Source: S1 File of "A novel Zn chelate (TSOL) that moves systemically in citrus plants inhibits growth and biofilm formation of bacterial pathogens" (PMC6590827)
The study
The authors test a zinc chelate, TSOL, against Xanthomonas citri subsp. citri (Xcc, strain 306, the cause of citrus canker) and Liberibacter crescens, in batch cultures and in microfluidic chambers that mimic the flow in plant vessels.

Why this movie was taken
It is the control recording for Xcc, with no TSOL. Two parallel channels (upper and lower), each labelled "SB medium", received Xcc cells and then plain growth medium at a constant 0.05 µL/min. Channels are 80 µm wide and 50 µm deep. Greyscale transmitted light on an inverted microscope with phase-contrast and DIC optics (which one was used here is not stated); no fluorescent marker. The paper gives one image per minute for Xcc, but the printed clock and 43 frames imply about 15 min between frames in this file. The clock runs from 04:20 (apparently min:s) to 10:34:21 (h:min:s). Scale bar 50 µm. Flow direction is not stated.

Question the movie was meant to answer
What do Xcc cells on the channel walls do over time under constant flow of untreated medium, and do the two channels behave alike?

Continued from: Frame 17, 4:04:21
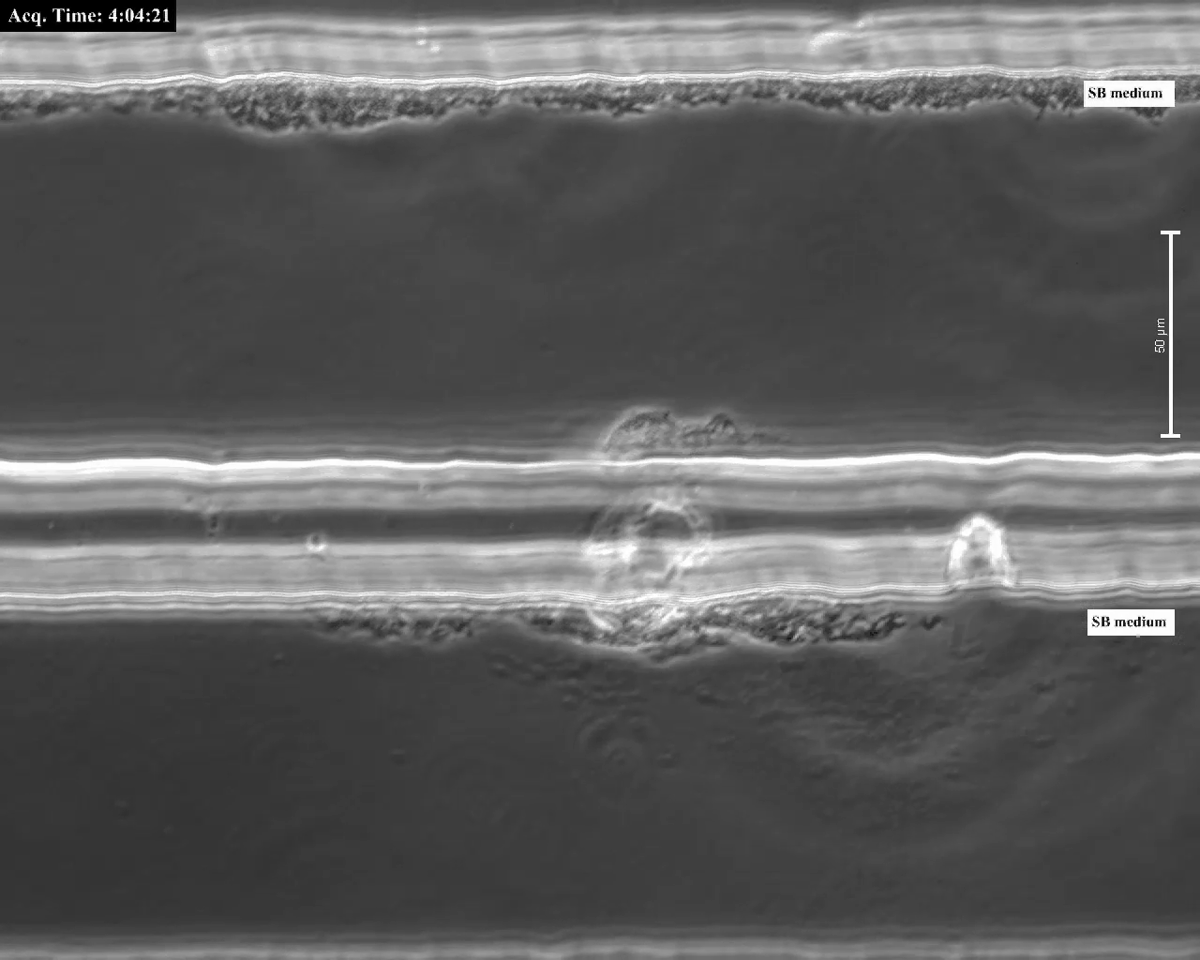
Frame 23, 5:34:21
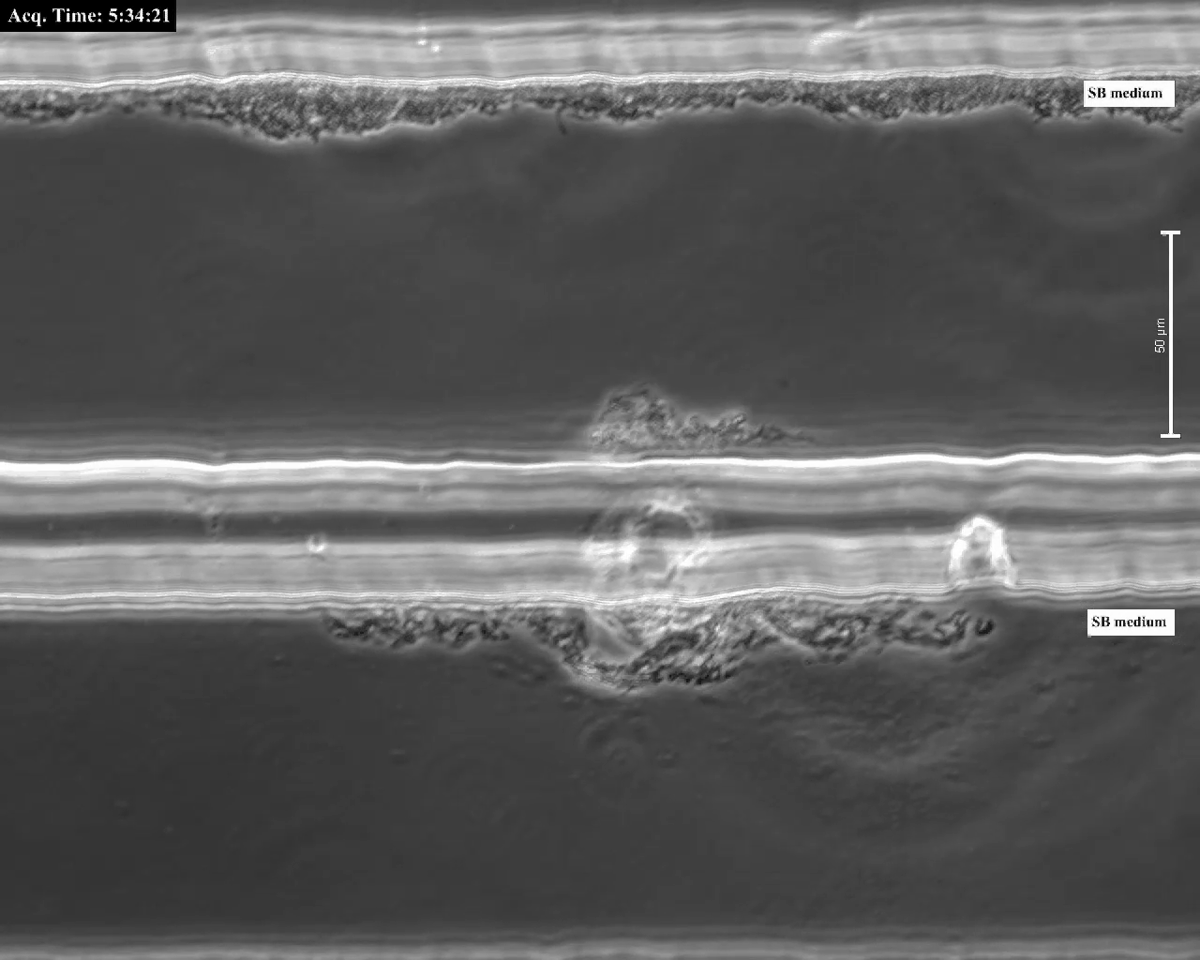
The Xcc that survived the break rebuild the lower-channel biofilm, mainly from the anchored stub and its neighbours. Over 90 minutes the stub deepens steadily from about 12 to 20 µm, and its downstream end advances roughly 12 µm. The sparse upstream patch thickens and nearly closes its gap with the stub. The exposed wall further downstream stays mostly bare, which suggests division by survivors contributes more than capture of passing cells.

Not all of the added depth is new cells. A cell-poor hollow opens between the wall and an outward-arching rim, where the first mound's hollow lay, and a narrower cleft opens downstream. Cells in the rim move outward by about 1.5–2 µm per 15 minutes, while cells in the downstream part move 2–3 µm along the wall, further than those in the upstream patch. Growth of a layer held at its upstream end could produce this stretching and arching, shear could too, and probably both act. A poorly attached arch could be the next weak point.

In the upper channel the small cluster grows from about 11 to 17 µm, mostly in the last 30 minutes, and its tail lengthens in the inferred flow direction. The opposite layer gains about 1.7 µm on average, nearly a quarter of its depth, along almost its whole length.

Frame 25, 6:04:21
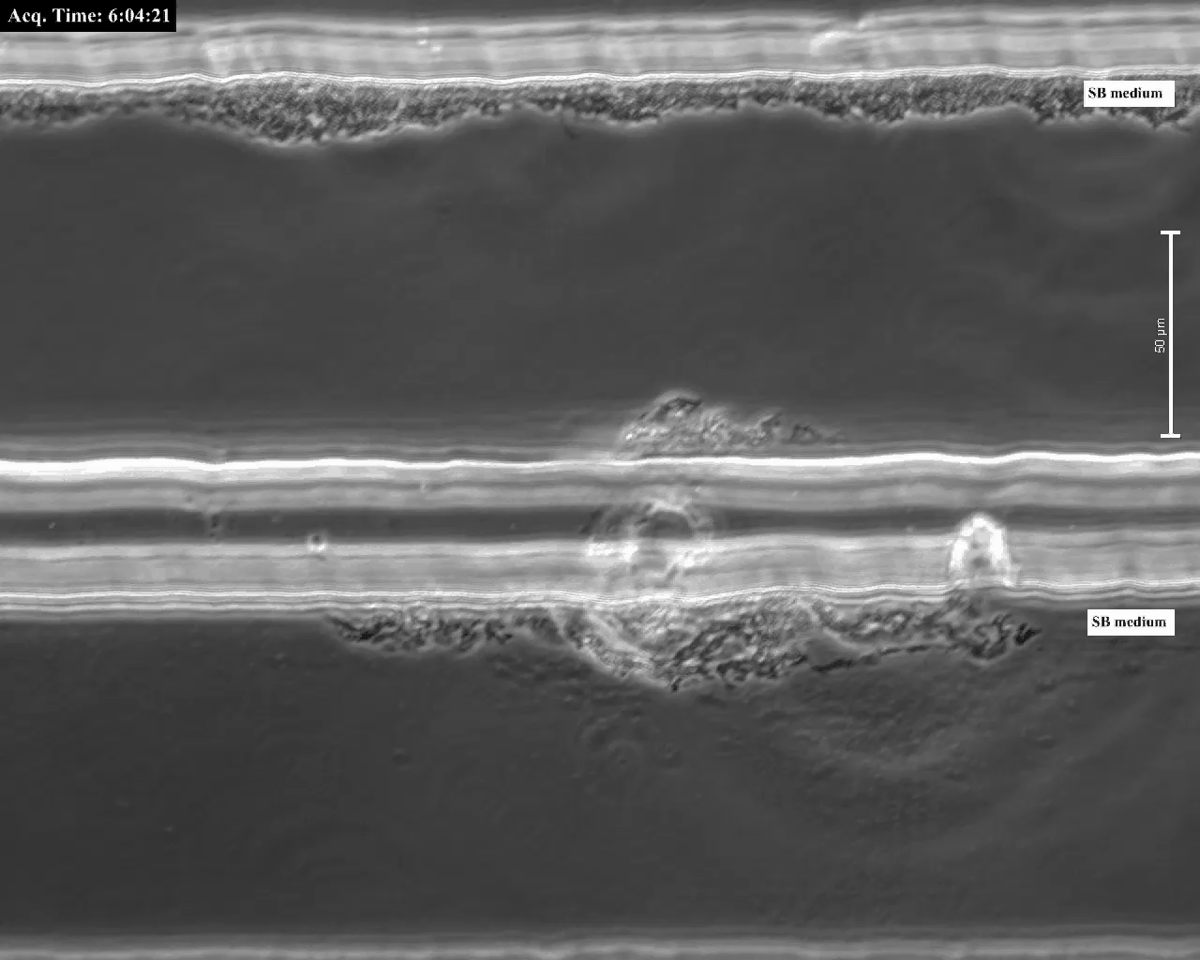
The lower-channel Xcc biofilm is again drawn downstream, but this time it folds and bridges rather than breaking. The outward-arching rim straightens into a slanting band against the mound, and the hollow behind it shrinks to a slit. The deepest part moves about 10 µm downstream while depth holds near 20 µm. The predicted weak point has so far yielded without detaching, and shear now better explains its shape than growth-driven buckling.

From the mound, a thin strand of cells reaches the downstream patch within 15 minutes, then thickens, roofing over the cleft. Flow probably pulled matrix-bound cells out like a streamer, though captured cells may contribute. The patch's end advances about 11 µm at a steady pace, by division, creep or both.

In the upper channel the small cluster shifts about 7–9 µm downstream, mostly in the first 15 minutes. Its upstream edge moves too, so it slid rather than just lengthened, losing about 2 µm of height. The opposite layer keeps its place and gains about 0.5 µm, consistent with firmer anchorage.

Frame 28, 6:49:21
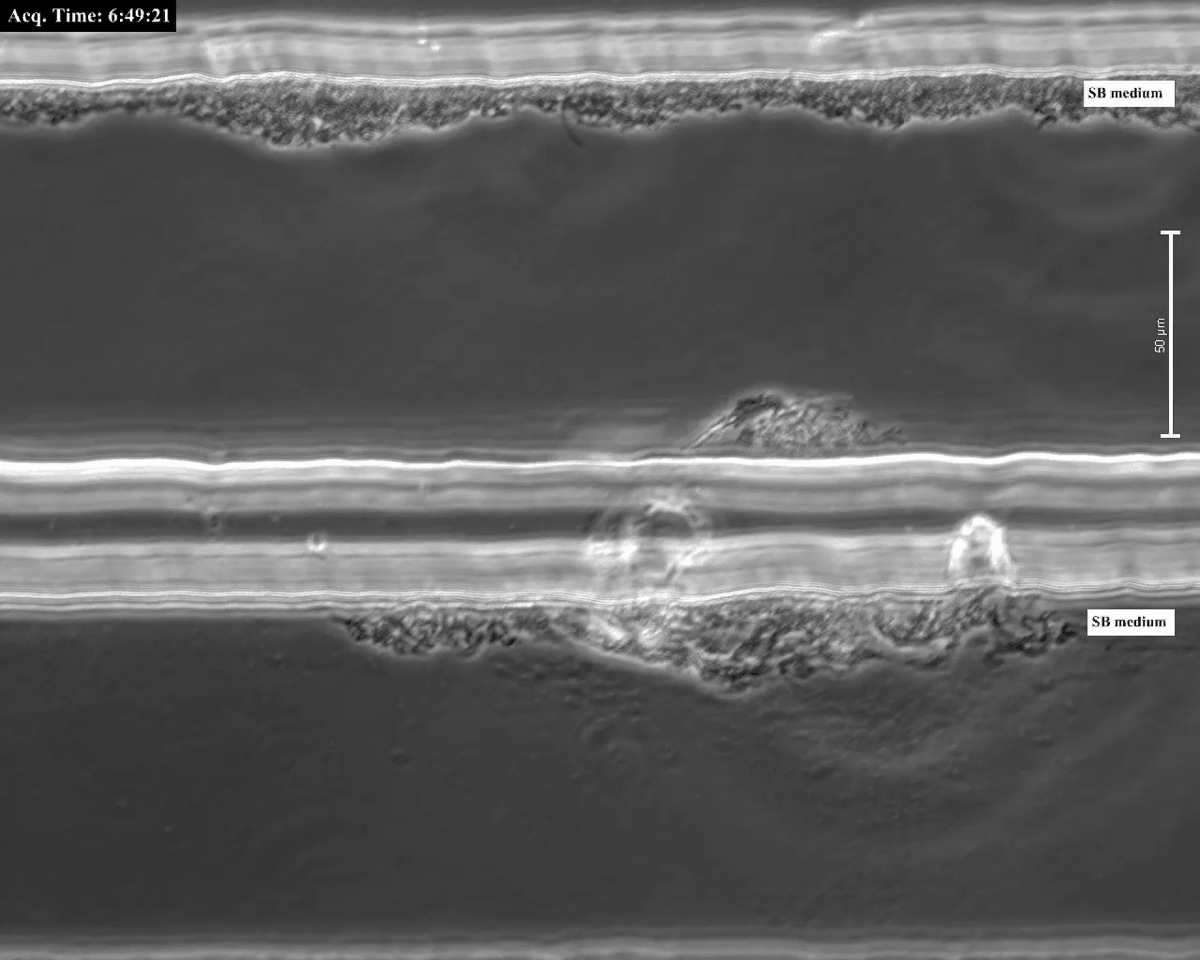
The lower-channel Xcc join their separate patches into one continuous biofilm, and the upper-channel cluster, like the lower dome before it, slides abruptly. In the lower channel the cell strand roofing the cleft holds for 15 minutes. Cells then fill most of the space beneath it, leaving a narrow seam. Division beside the strand and downstream creep of the mound probably both contribute, as its tip advances steadily by about 14 µm with only 1–2 µm of added depth. The slit behind the slanting band nearly closes into a smooth upstream ramp, so the arch did not become the break point.

The upper cluster stays put for 30 minutes while its tail lengthens about 5 µm. In the last 15, its upstream edge moves about 17 µm and its peak more than 20, merging the two lobes into one dome of similar height. Oblique upstream strands suggest matrix-bound cells under tension, still tethered. The opposite layer gains at most about 1 µm.

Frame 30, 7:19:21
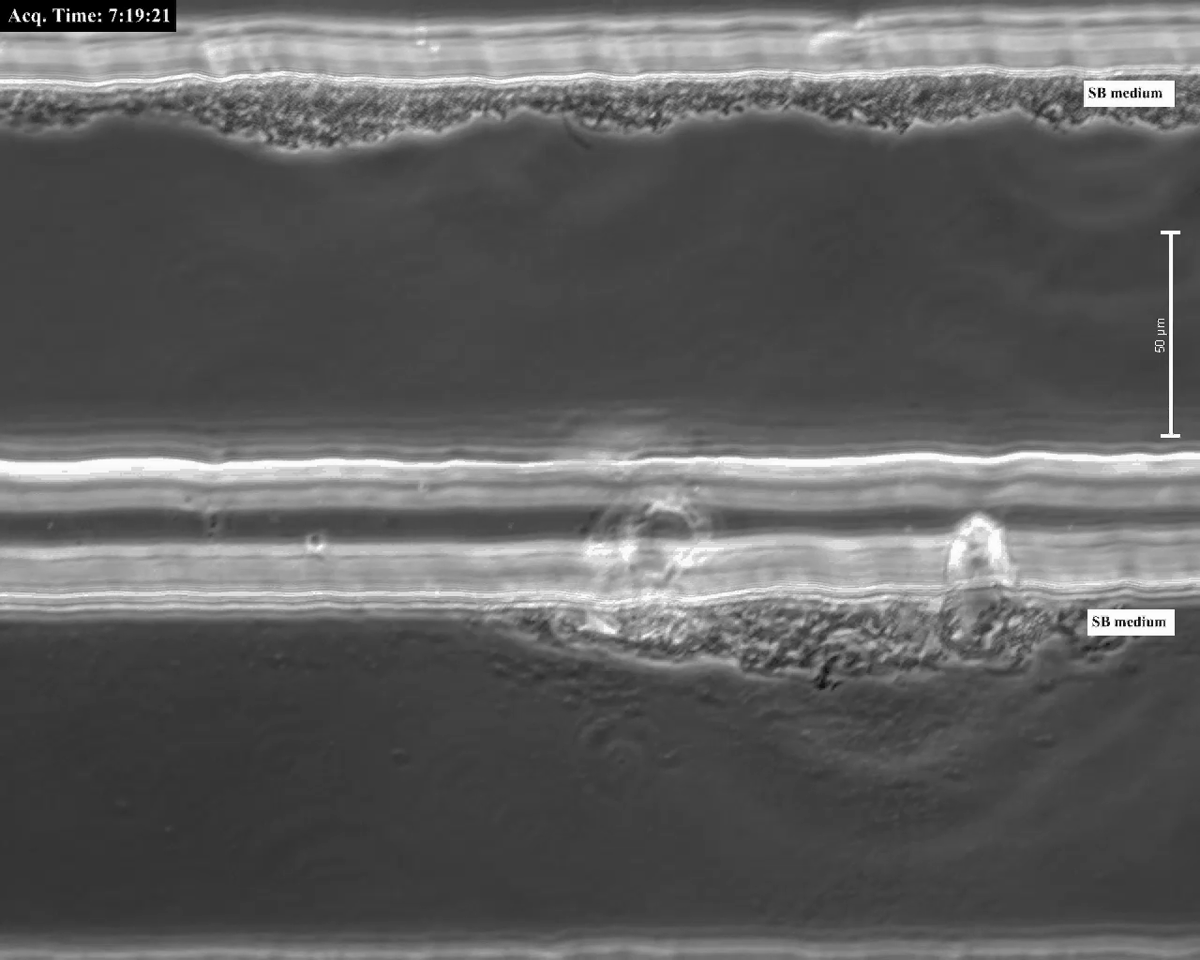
The anchored Xcc clusters give way in both channels within the same 15 minutes. In the upper channel, the small cluster first creeps about 4–5 µm downstream with its oblique strands still taut, then vanishes and leaves the wall bare, apart from the faint haze that marked the site from the start. As in the lower dome, a slide preceded complete release, so those strands were probably its last tethers. The opposite layer stays in place, with at most slight thickening.

In the lower channel, the upstream patch hardly moves at first, then disappears, baring about 35 µm of wall. Meanwhile the mound's deepest point advances about 5 µm, then nearly 20 more, and its surface flattens by 2–3 µm. A rounded, fold-like lobe appears near its leading end. Cells just downstream of the patch keep their place, so the patch was more probably swept off than dragged into the mound. Its loss corrects my earlier view that sloughing selects only protruding masses: low-lying cells can fail too. The shared timing suggests a brief flow disturbance, though coincidence is possible.

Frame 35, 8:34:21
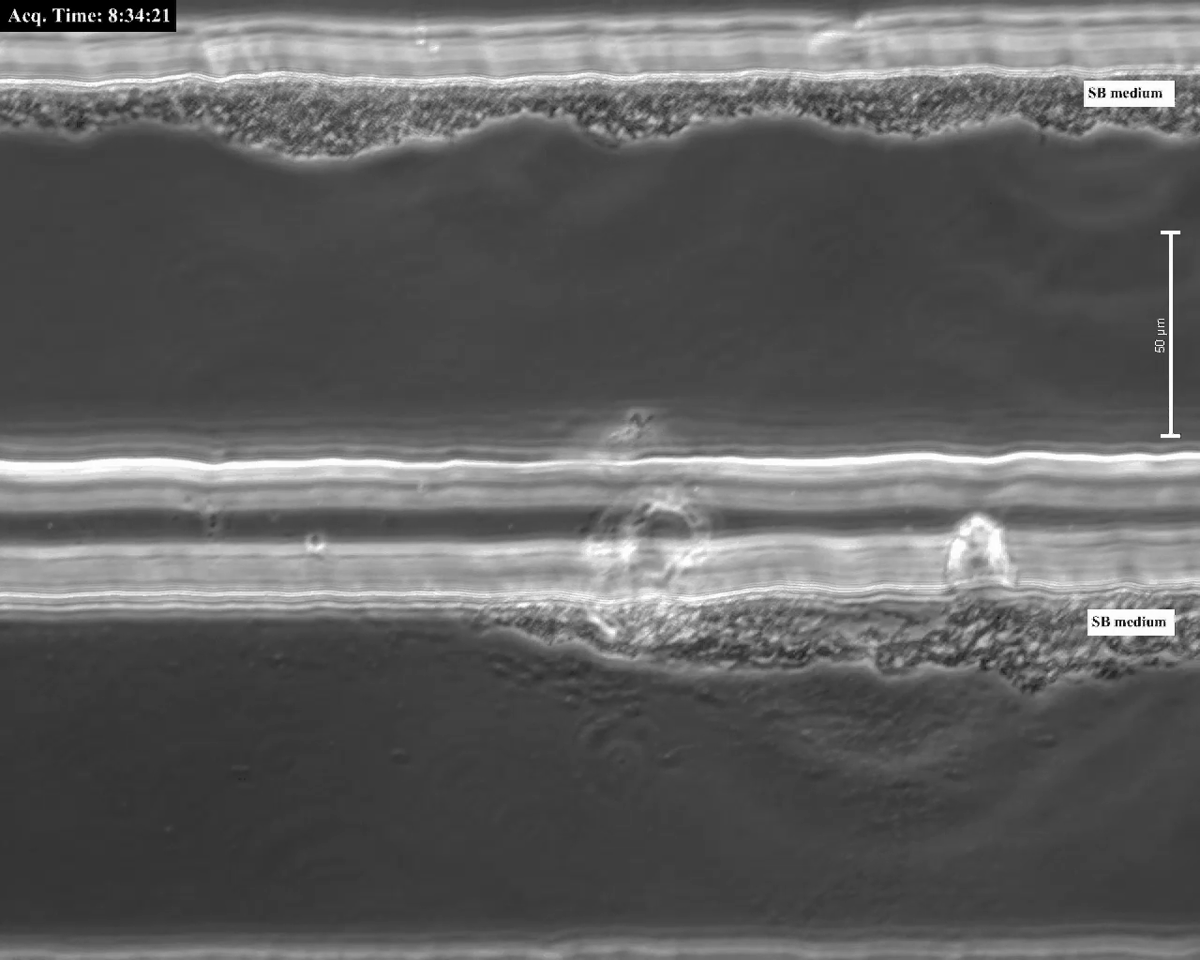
The Xcc biofilms gain ground in both channels with no further large release. The upper layer thickens gradually, from about 18 to 20 µm at its deepest bulge and by just over 1 µm in its thinner stretches. Division of attached cells probably drives this, and the slight downstream shift of the deepest bulge suggests shear skews it. Small gains have added up: averaged along the wall, this layer is now about 2.7 times as deep as at the start, without a visible setback.

In the lower channel, the mound's deepest part creeps about 50 µm downstream over 75 minutes, at roughly 7–12 µm per 15, while keeping a depth of about 20–24 µm. Its upstream end holds, so the biofilm is drawn out between them. A cell-poor zone now opens near the wall behind the deepest part, resembling the stretched tail before the earlier break and possibly the next weak point.

The bared lower wall stays essentially empty, again arguing against rapid capture. Where the upper cluster was lost, cells come into view within the lingering haze about 30–45 minutes before the end of this interval and sharpen gradually into a clump some 10 µm across. This favours regrowth from an out-of-focus remnant over sudden arrival of a clump, though capture could add to it.

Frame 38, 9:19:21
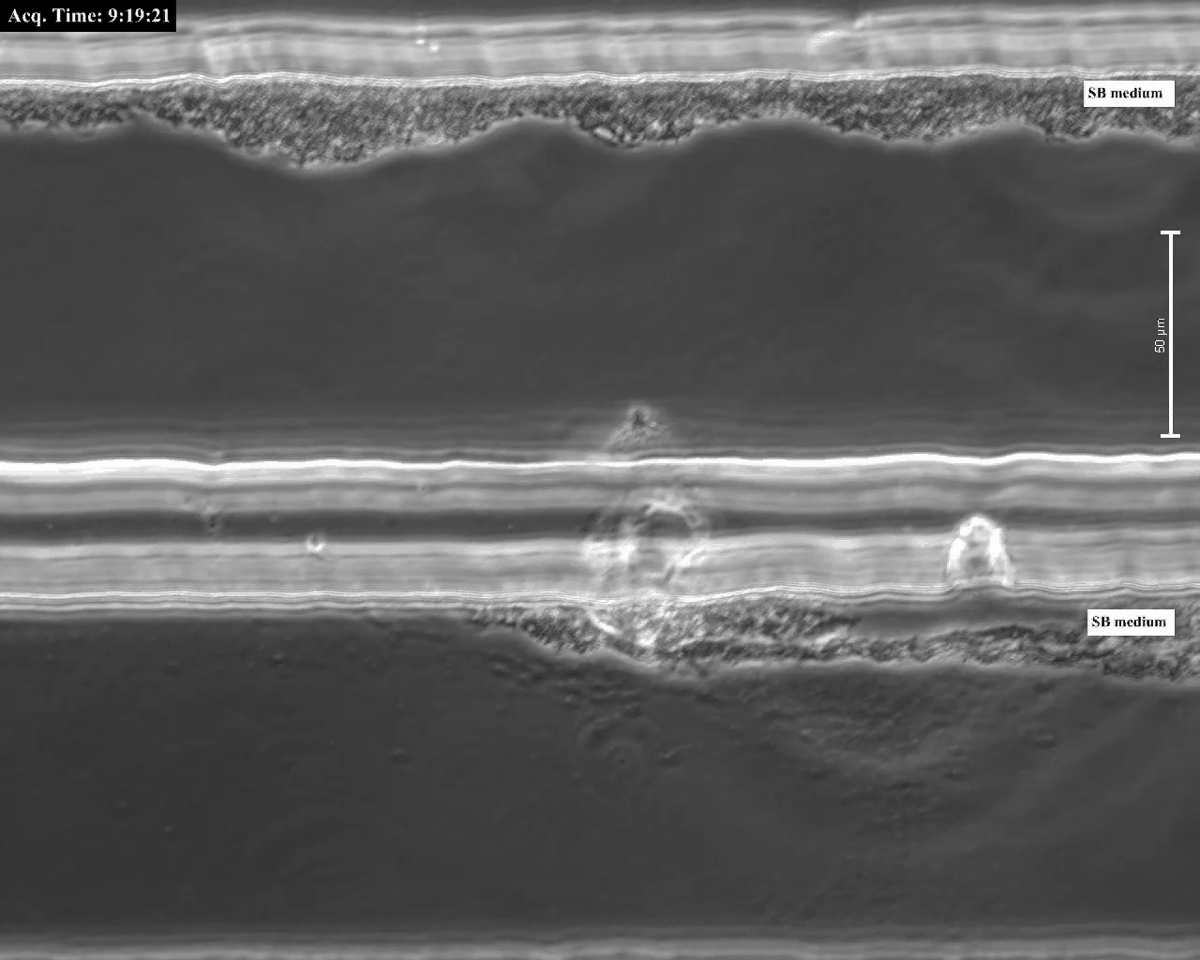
The lower-channel Xcc biofilm is peeling from its wall while the displaced mass stays tethered, as the weak point suspected earlier opens up. The mound's deepest part advances about 13–15 µm per 15 minutes at first, faster than before, and reaches the edge of the view. Behind it, the cell-poor space along the wall lengthens steadily from about 30 to at least 55 µm, roofed by a cell band some 8–10 µm thick. The band straightens and its surface smooths, as expected of matrix-bound cells under tension, while the upstream stub stays anchored. Shear is thus probably carried increasingly by cell–cell and matrix bonds rather than wall adhesion. It has not broken, but it resembles the prelude to the earlier release.

In the upper channel, the layer's deepest bulge gains about 2 µm, and the stretches on either side gain about 1 µm, so this is growth along the whole layer rather than local redistribution. The new clump opposite persists and becomes more distinct, now roughly 16 µm wide at its base. That is probably too fast for division alone, so capture or a remnant entering focus likely contributes.

